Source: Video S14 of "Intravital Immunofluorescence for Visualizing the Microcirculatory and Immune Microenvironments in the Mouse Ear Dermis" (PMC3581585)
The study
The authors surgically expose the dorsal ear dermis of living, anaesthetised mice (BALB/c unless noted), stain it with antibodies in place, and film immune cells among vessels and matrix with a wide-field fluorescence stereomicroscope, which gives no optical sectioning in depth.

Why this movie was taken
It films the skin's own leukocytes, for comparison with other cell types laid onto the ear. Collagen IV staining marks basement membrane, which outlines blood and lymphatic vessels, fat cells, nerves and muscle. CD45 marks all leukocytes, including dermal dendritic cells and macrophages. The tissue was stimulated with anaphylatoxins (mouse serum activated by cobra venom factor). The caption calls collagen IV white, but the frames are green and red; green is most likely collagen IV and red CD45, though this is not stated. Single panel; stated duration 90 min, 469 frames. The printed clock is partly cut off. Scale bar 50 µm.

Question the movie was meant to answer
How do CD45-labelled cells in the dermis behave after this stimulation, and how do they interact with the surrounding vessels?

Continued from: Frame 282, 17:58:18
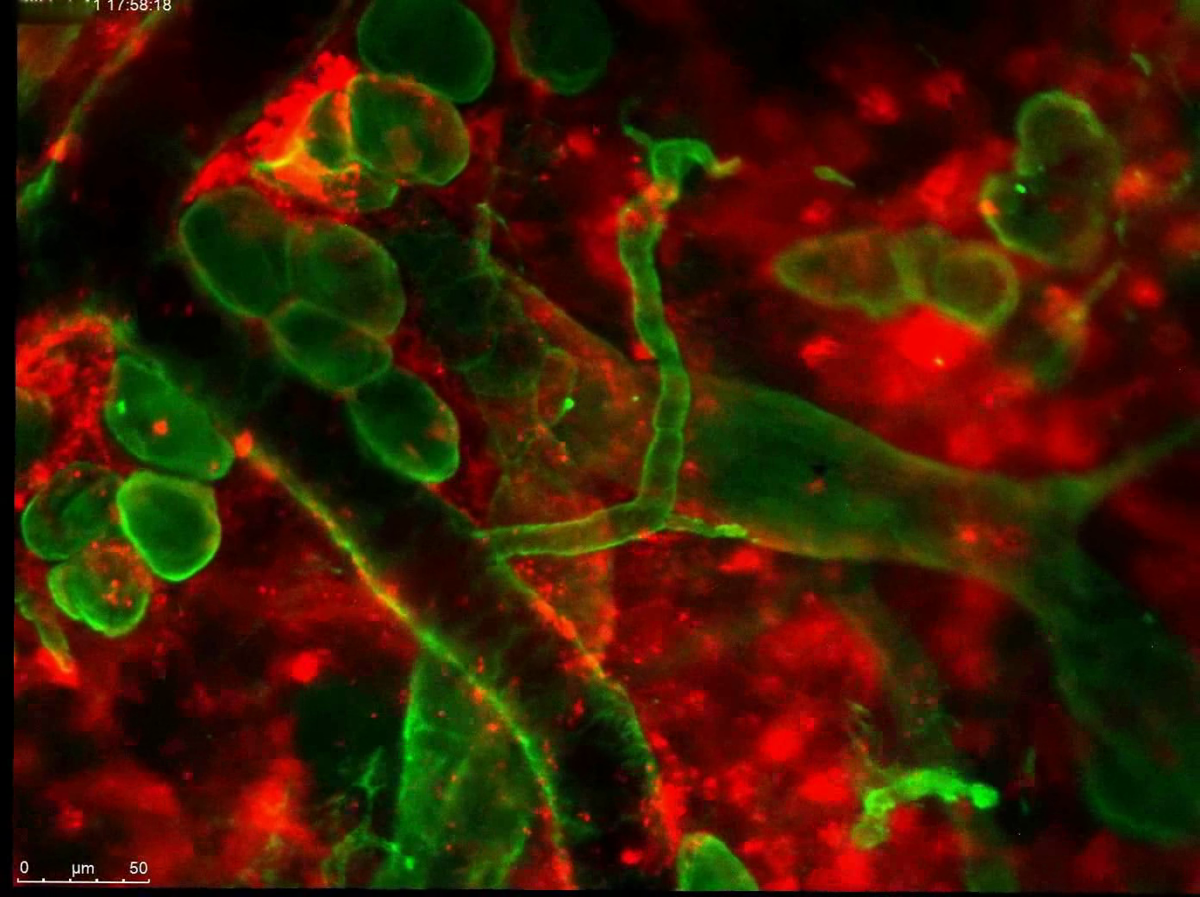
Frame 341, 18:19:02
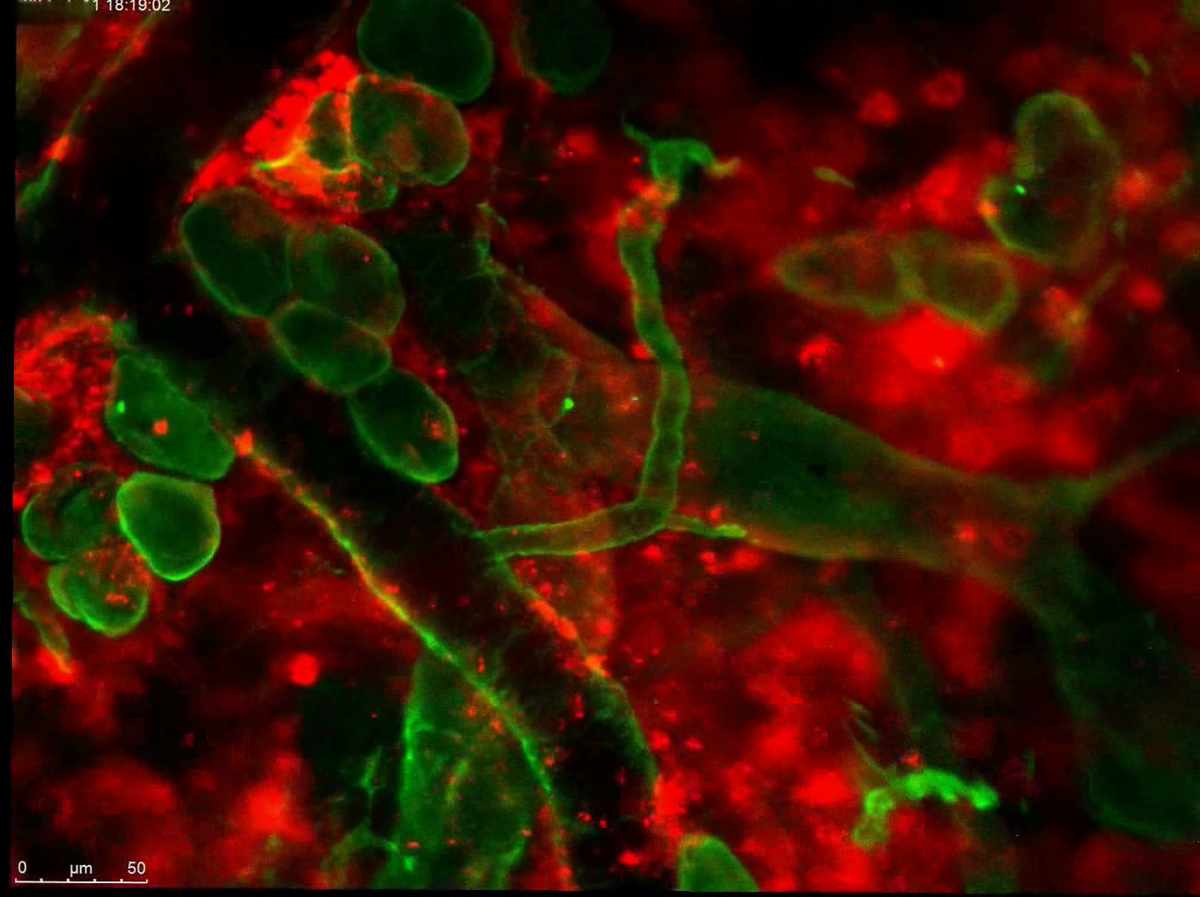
The leukocyte searching the broad sleeve turns back once more and probably leaves it beside the capillary stub. Its CD45 spot rounds up and moves about 15 µm from the midline toward the lower border by 18:02:32, near 4 µm/min, which fits actin-driven crawling. A spot then appears nearer the stub, overlies it at 18:04:14 and joins the CD45-positive cluster below by 18:04:33. One larger jump at 18:03:16, where the view also changes, leaves the identity probable rather than certain.

The cluster swells as the cell joins it. Smaller spots then separate around its persisting core, and at least two wander into the matrix below and change direction. This looks like leukocytes joining and leaving a shared site, though cells at another depth could look alike.

From about 18:17:30 a CD45-positive cell stretches up from beside the cluster, passes the base of the stub and stands just inside the border by the end. It comes from the local matrix, so no new recruitment is needed.

The clock advances only about nine seconds per image in two short stretches here, so paces there are uncertain. The ragged sleeve patch and the masses among the fat cells stay anchored, and no leukocyte visibly crosses a blood-vessel wall.

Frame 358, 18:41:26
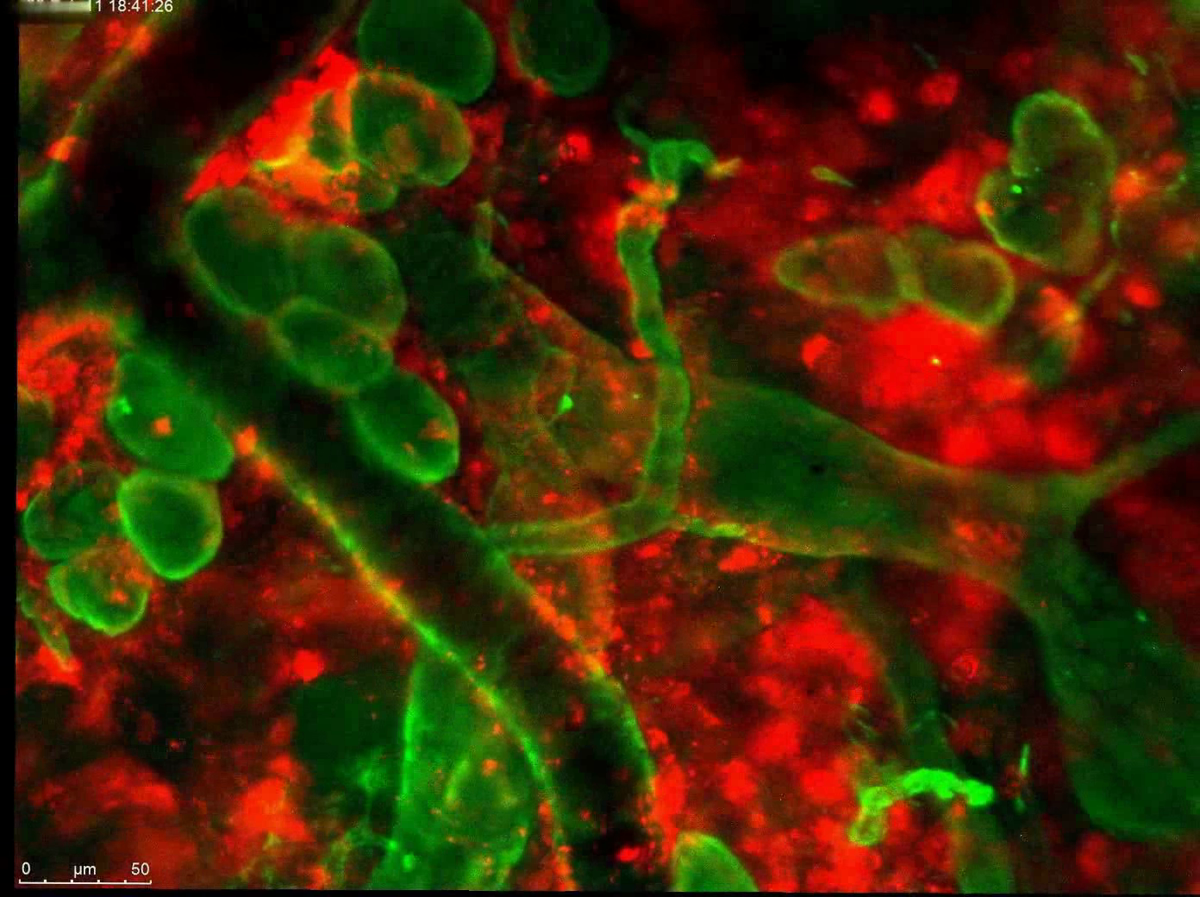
A leukocyte at the capillary stub crawls out over the broad sleeve, repeating the border-to-sleeve excursions seen earlier. Its CD45 spot first slides along the border, then crosses obliquely toward the sleeve's interior, changing outline as it goes and covering about 27 µm in five and a half minutes. That pace, near 5 µm/min, fits amoeboid crawling; it could again lie inside, above or below the sleeve.

The record then skips from 18:24:33 to 18:40:09. Afterwards no matching spot remains on the sleeve, so the cell's fate is unknown. Both signals are brighter and the wide vessel's walls softer, so the extra CD45 grains around the capillary bend do not show recruitment.

The brighter collagen IV shows the sleeve narrowing, then widening into a branch with a blunt, rounded end. Uneven calibre and a blind end are typical of initial lymphatics, which favours that identity, though the branch may simply leave focus. The CD45 masses among the fat cells stay anchored, and no wall crossing is visible.

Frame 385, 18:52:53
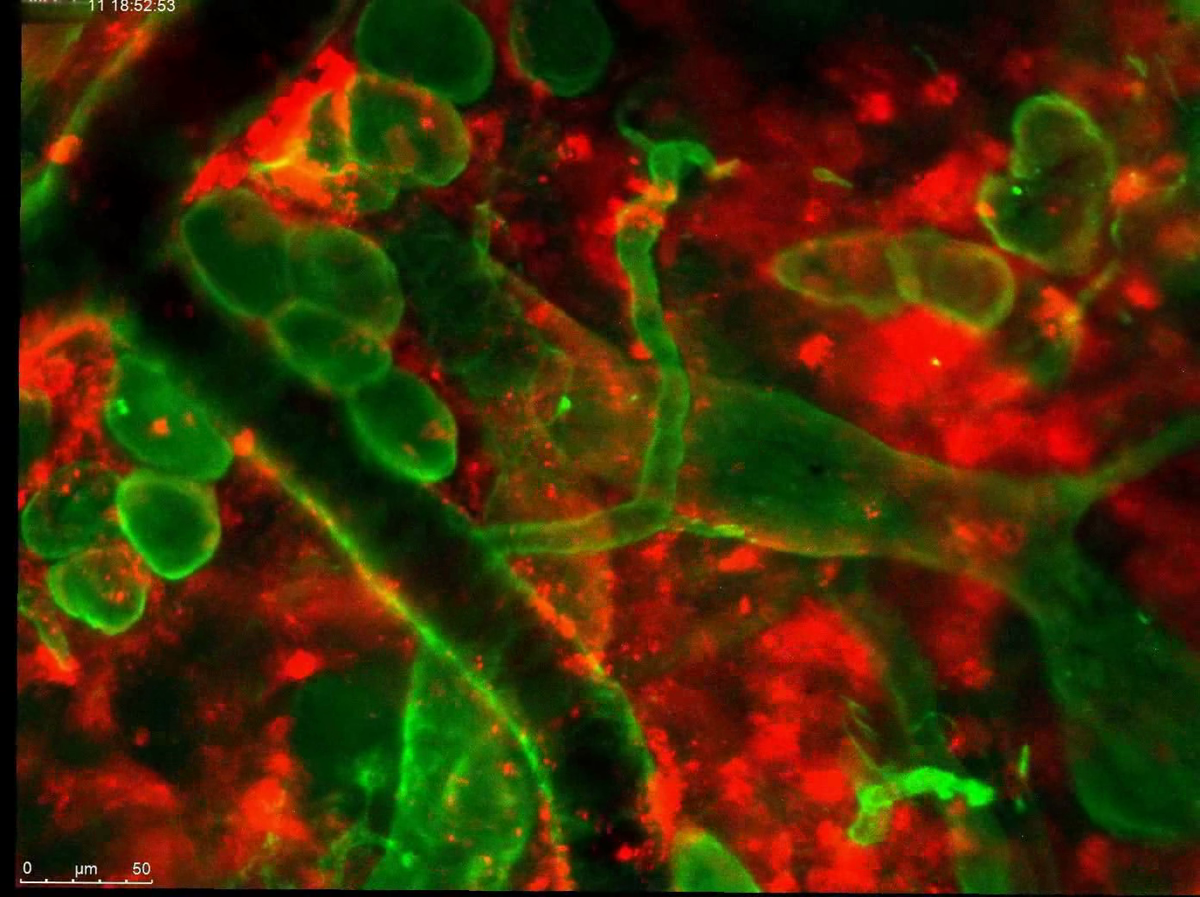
A leukocyte patrols along the broad sleeve's lower border, then turns inward. Its CD45 spot is on the border by 18:43:33 and creeps toward the tapering end for nearly eight minutes at only about 3 µm/min, remaining within a few micrometres of the wall. In the last 100 seconds it moves about 8-10 µm obliquely toward the interior, roughly doubling its pace, while the stub and border stay fixed. Hugging the edge suggests guidance by basement membrane or adhesion to it, but the cell may be inside, outside or over the probable lymphatic, so entry is not shown.

A second small leukocyte, in the matrix, crosses the faint tube from one side to the other. It reaches the near edge by about 18:43, lingers over the tube from 18:45:15 to 18:49:04, then leaves the far edge, covering about 17 µm in two minutes (near 8 µm/min), and continues toward the thick collagen IV strand. Its pause and release again fit stop-and-go amoeboid searching, and it could have gone over or under the tube.

The large CD45 masses stay anchored, and no leukocyte visibly crosses a wall.

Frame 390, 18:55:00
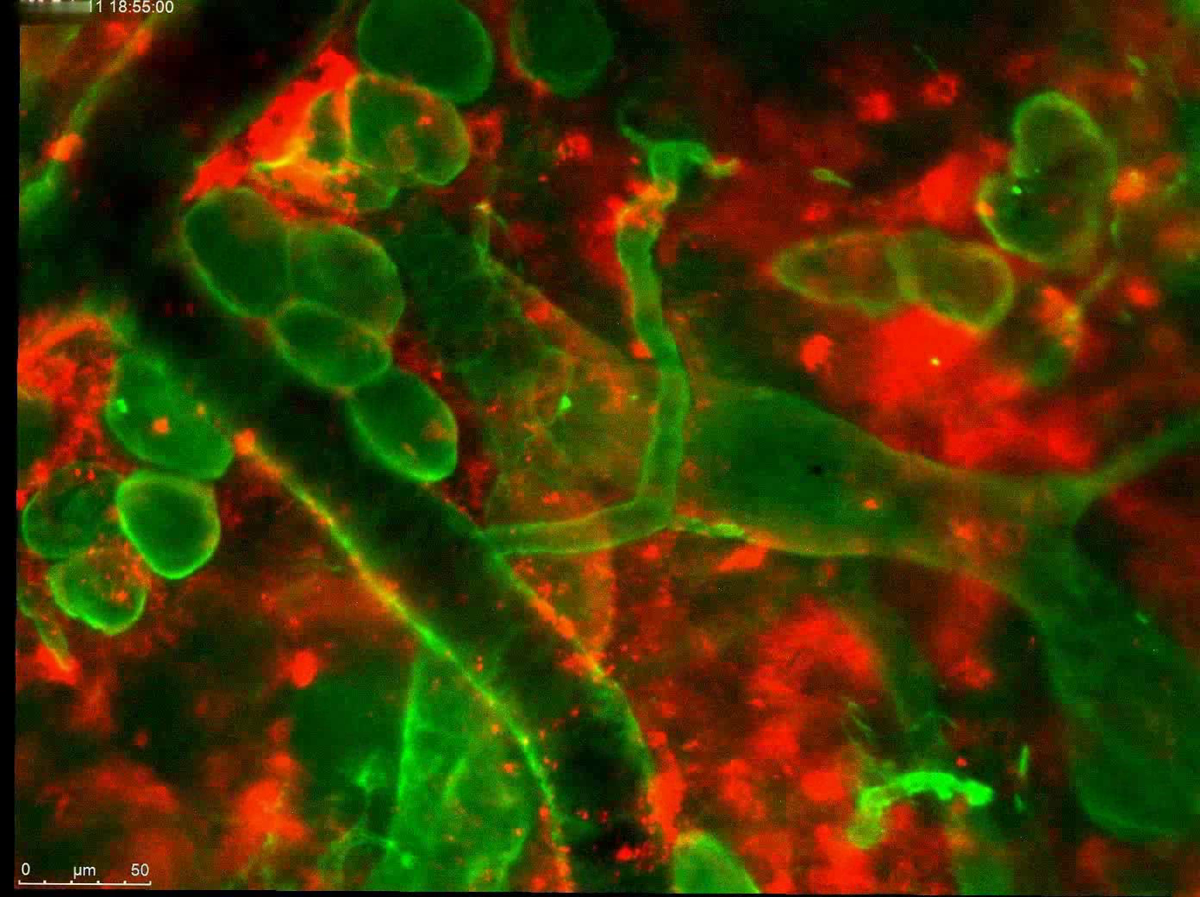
The sleeve leukocyte has slowed again and is not extending its inward turn. Its CD45 signal changes from a loose, speckled patch to a compact spot only a few micrometres away, toward the sleeve's midline, in just over two minutes. That is about 2 µm/min, well below the burst that ended the previous interval, so the turn was brief, like the earlier stop-and-go excursions. The cell may have drawn in its protrusions and paused, but display and sharpness also change here, which could produce the compaction and part of the shift.

The leukocyte that crossed the faint tube keeps crawling in the matrix, running roughly 10 µm or more close above the thick collagen IV strand and changing direction as it goes.

Just below the sleeve's lower border, an elongated CD45-positive cell holds its place and changes outline slightly. Small spots beneath it fade or become hard to separate from it; they could be fragments, processes or cells leaving focus, so joining is unproven.

The CD45 masses among the fat cells and along the wide vessel's walls stay anchored. No leukocyte visibly crosses a wall, and most cells still behave as sessile residents.

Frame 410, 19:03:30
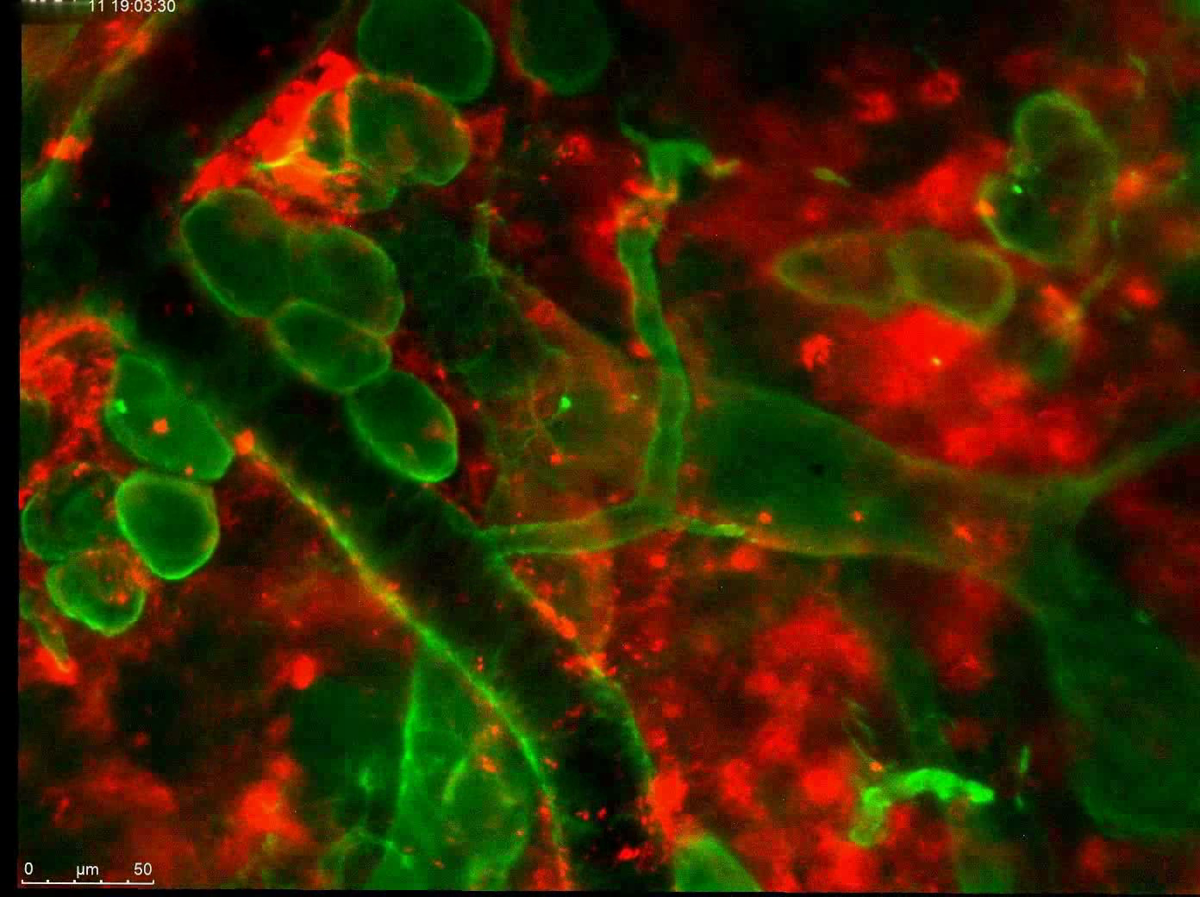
Two leukocytes now search the probable lymphatic at once, each reversing, which again argues against steady chemotaxis. The cell that had slowed drifts back from the midline toward the lower border until 18:59:15, at about 2 µm/min. It then runs about 11 µm toward the capillary stub in 76 seconds, but turns inward and back toward the tapering end, finishing only about 7 µm from its start.

The second cell, distinct at the border beside the stub by 18:56:17, moves about 8 µm inward in 100 seconds, pauses, then heads toward the tapering end at about 6 µm/min. These speeds fit amoeboid crawling, but depth remains unresolved, so lymphatic entry is not shown.

Deeper in the matrix, a small CD45-positive spot appears progressively closer to the thick collagen IV strand, reaching its edge by 19:03:30. It may be one cell crossing over or under the faint tube at roughly 8 µm/min. The elongated cell below the border and the masses among the fat cells stay anchored; no leukocyte visibly crosses a wall.

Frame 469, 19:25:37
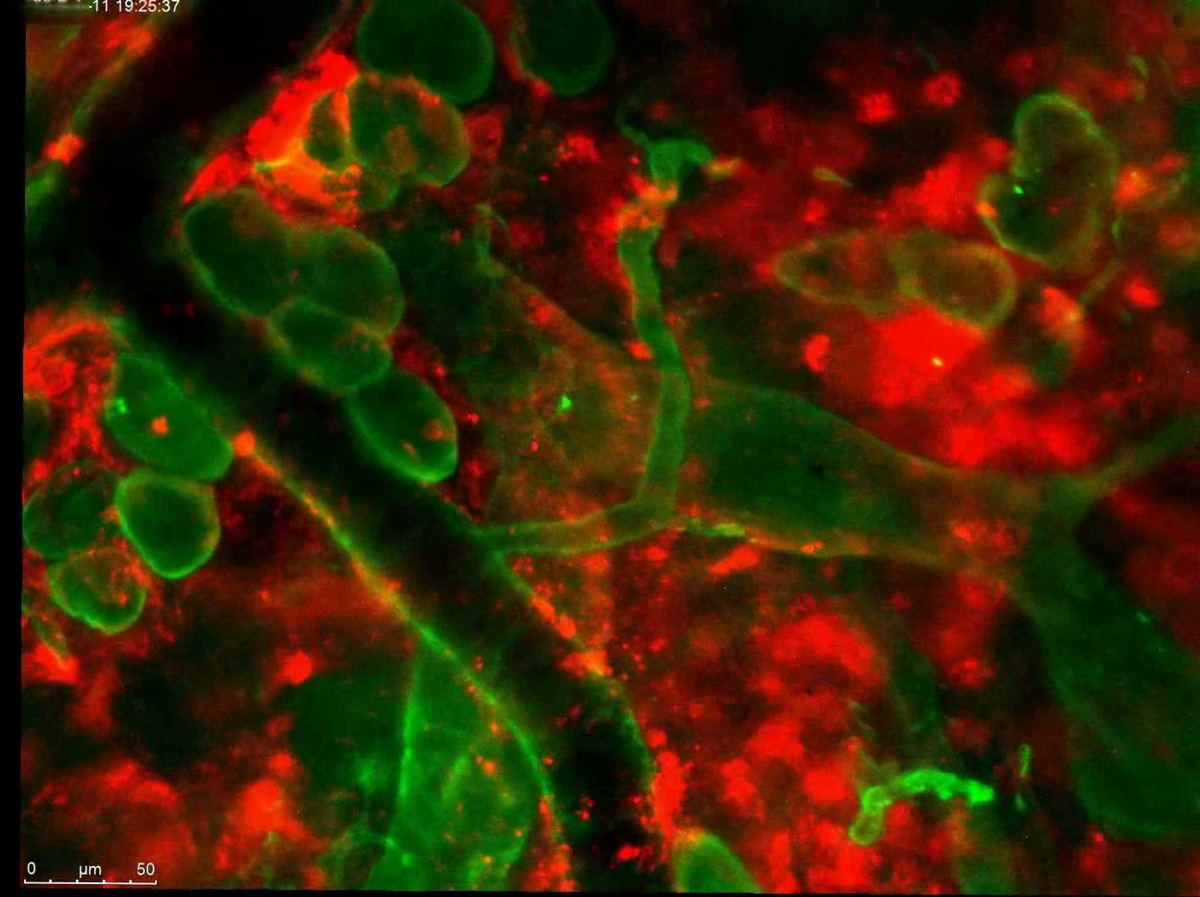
Leukocytes over the probable lymphatic part ways across opposite borders. The CD45-positive cell nearer the tapering end drifts along the midline, then from about 19:09:51 crawls roughly 30 µm to the upper border, crossing it at about 19:15:49 and moving on into the CD45 haze beyond. That is near 5 µm/min. The cell nearer the stub crosses the lower border at about 19:09, wanders in the matrix just outside for some six minutes, returns to the border, steps out once more and finally rests on it, lengthening at the end. Such repeated crossing in outline suggests local searching with adhesion to the border; whether it passes through the wall or over it is unresolved.

The spot at the thick collagen IV strand merges with neighbouring CD45 signal by about 19:05, so its approach did not become a lasting contact. The elongated cell below the border and the fat-cell masses stay anchored.

Across about 3.5 hours of clock time, mostly sessile leukocytes coexist with a few that search locally, and no blood-vessel wall crossing is shown. In unstimulated ear skin, dermal dendritic cells already crawl at about 4 µm/min [PMC2583051], so the crawling alone cannot be credited to the anaphylatoxins.

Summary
The ear dermis holds leukocytes in a matrix crossed by vessels and fat cells, whose basement membranes carry collagen IV. From 15:54:48 to 19:25:37, most large CD45-positive masses between fat cells and along the wide vessel stayed put, probably as sessile macrophages. A few smaller leukocytes crawled at about 2-10 µm/min, consistent with actin-driven amoeboid motility. They paused and reversed over the broad sleeve, a probable initial lymphatic: along and across it and back (15:54:48-16:05:10), a crossing of the lower border and return by 16:42, looping search from 17:33 to 18:04, border patrol at 18:43-18:52, and two cells leaving across opposite borders after 19:09. The arrowed leukocyte crawled under a faint collagen IV lobe's edge or over it, then across the outline of a capillary (16:17-16:33). Brightness and focus changes prevent reading new CD45 spots as recruitment. The record skips about 32 minutes after 16:43:28 and 16 after 18:24:33, so moving cells cannot be followed across these gaps. In several stretches the clock advances only 2-10 seconds per image instead of 25, although cells move just as far per image; it probably lags there. The clock span also exceeds the stated 90 minutes, so all speeds depend on the timing being right.

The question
The movie answers partly. It shows two behaviours: anchored leukocytes, whose masses match between 15:54:48 and 19:25:37, and a small crawling minority (16:00:48, 16:32:56, 17:29:01, 17:58:18, 18:52:53, 19:03:30). Crawling cells repeatedly crossed the outline of the sleeve in both directions, passed the capillary, and joined or left a CD45-positive cluster just below the sleeve's border. Without depth sectioning, this shows neither adhesion nor entry, and no blood-vessel wall crossing was demonstrated. The diverging paths at 16:24:53 and 16:32:56 and the many reversals argue against one shared gradient. There is no unstimulated comparison in the movie and no subtype marker, and dermal dendritic cells crawl at similar speeds in unstimulated ear skin elsewhere [PMC2583051], so neither the anaphylatoxin effect nor cell identity can be settled.

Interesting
1. Leukocytes repeatedly pass the sleeve's border beside the capillary stub, inward (16:36:20, 17:31:59, about 18:18) and outward (16:42:12, about 18:04), with a CD45-positive cluster standing just below. This could mark a two-way lymphatic portal or a favoured adhesive track. Confidence is moderate for the repeated traffic, low for a portal, because depth is unknown and low CD45 background over the sleeve makes cells easier to see. Test with LYVE-1 staining and two-photon imaging, looking for basement-membrane gaps and CCL21.

2. The first crawling leukocyte reached a hazy CD45 patch by the sleeve's lower border at about 16:23. Apart from one short excursion at 16:36, a compact spot then held that place to the end, suggesting that a searching cell can settle. Confidence is moderate, because the gaps could hide a replacement. Test with photoconversion and long three-dimensional tracking.

3. The arrowed leukocyte crossed the edge of a blunt collagen IV lobe and then the capillary's outline. If the lobe belongs to the lymphatic, this may be an entry event. Confidence is high for the path, low for entry. Test with LYVE-1 and optical sectioning, with and without integrin blockade and in unstimulated ears.

